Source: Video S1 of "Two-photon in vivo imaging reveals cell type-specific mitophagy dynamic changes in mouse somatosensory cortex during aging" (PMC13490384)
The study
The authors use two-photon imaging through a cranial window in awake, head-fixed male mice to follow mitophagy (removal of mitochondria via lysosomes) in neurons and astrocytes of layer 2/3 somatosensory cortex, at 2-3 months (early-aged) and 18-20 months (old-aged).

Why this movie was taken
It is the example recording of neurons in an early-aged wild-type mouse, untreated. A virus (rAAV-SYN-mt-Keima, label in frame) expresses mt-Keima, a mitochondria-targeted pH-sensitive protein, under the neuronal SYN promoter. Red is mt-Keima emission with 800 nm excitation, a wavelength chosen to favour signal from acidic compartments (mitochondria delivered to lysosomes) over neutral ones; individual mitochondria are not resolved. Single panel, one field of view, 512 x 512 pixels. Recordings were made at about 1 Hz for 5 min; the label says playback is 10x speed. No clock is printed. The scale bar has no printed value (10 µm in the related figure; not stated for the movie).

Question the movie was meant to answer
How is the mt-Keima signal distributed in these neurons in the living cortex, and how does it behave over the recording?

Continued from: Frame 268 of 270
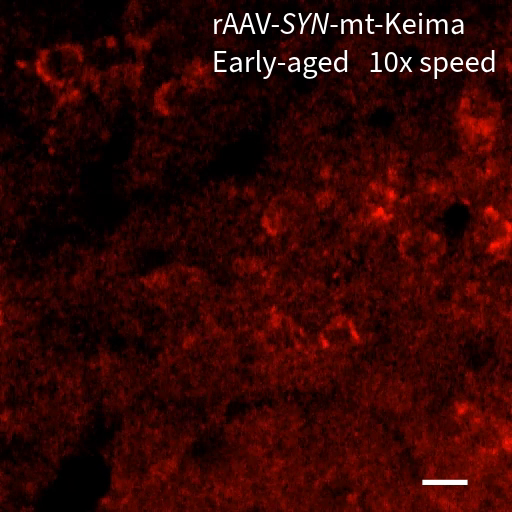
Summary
Neurons enclose worn mitochondria in autophagosomes and deliver them to lysosomes. mt-Keima resists lysosomal proteases (PMC6008047), so its acid-favoured signal reports accumulated mitophagy. Here the neurons carried that signal as patchy perinuclear rings, crescents and clumps, over a weak, grainy neuropil. The movie holds 90 images, each shown three times. At the stated 1 Hz or so they span about 90 s, which agrees with the 10x label if playback is 30 frames per second; it is then an excerpt of the 5 min recording.

For most of that time the perinuclear pattern did not change. Two kinds of brief event interrupted it. At about 58 and 62 s (frames 175 and 187), structures across the whole field were redrawn for one image each, bringing much the same extra rings into view both times, as expected if the awake animal's brain moved in depth. At about 29, 31, 71 and 82 s (frames 88, 94, 214 and 247), and more weakly at others, a soft-edged patch of tissue roughly 15-25 µm across (if the bar is 10 µm) brightened or dimmed by about 30% for one image, cells and neuropil together. By the end, the same somata remained brightest, so the lysosomal pool showed no clear net change.

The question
The movie answers this partly. Distribution is fairly clear: acid-favoured mt-Keima signal is most concentrated around neuronal nuclei, uneven between cells, and weaker in the neuropil (frames 1, 160, 214, 268). The extensive neuropil could still hold much of the total, and some signal may be neutral mt-Keima.

Its behaviour is a stable pattern over about 90 s, interrupted by one-image disturbances (frames 94, 175, 187, 247). In cultured neurons acidification follows damage by many hours (PMC6959996), so little turnover was expected. The field dims by only about 6%, unevenly, probably through slow drift and slight bleaching, which could hide small real losses. No individual delivery event is resolved, and one field gives no mitophagy rate or age comparison.

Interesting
1. Perinuclear signal is lopsided. The right-hand cell of the lower mid-field pair keeps clumps on opposite flanks of its nucleus, and the upper right soma has a heavy crescent on one side, throughout the movie. Lysosomes may gather at preferred sites, perhaps near dendrite bases. I am fairly sure of the asymmetry in this plane, much less of its cause. Z-stacks with LAMP1 and a cell-fill marker would test it.

2. Neighbouring neurons differ in brightness. This could reflect mitophagic load or neuronal subtype, but expression and depth are equally plausible; confidence in a biological difference is low. Volumetric acid-to-neutral mt-Keima ratios with subtype markers would separate these.

3. Small foci persist in place, including one in the neuropil above the pair at about twice its surroundings. They could be stationary lysosomes in neurites, local degradation sites, or edges of other cells. I am fairly sure they persist, unsure of their identity. Sparse neurite labelling with a lysosomal marker, then electron microscopy, would identify them.

4. The one-image patches are unexplained. Movement-related optics is my first guess; a diffuse neutral mt-Keima change is possible. Faster imaging with a second, pH-insensitive label would tell them apart.

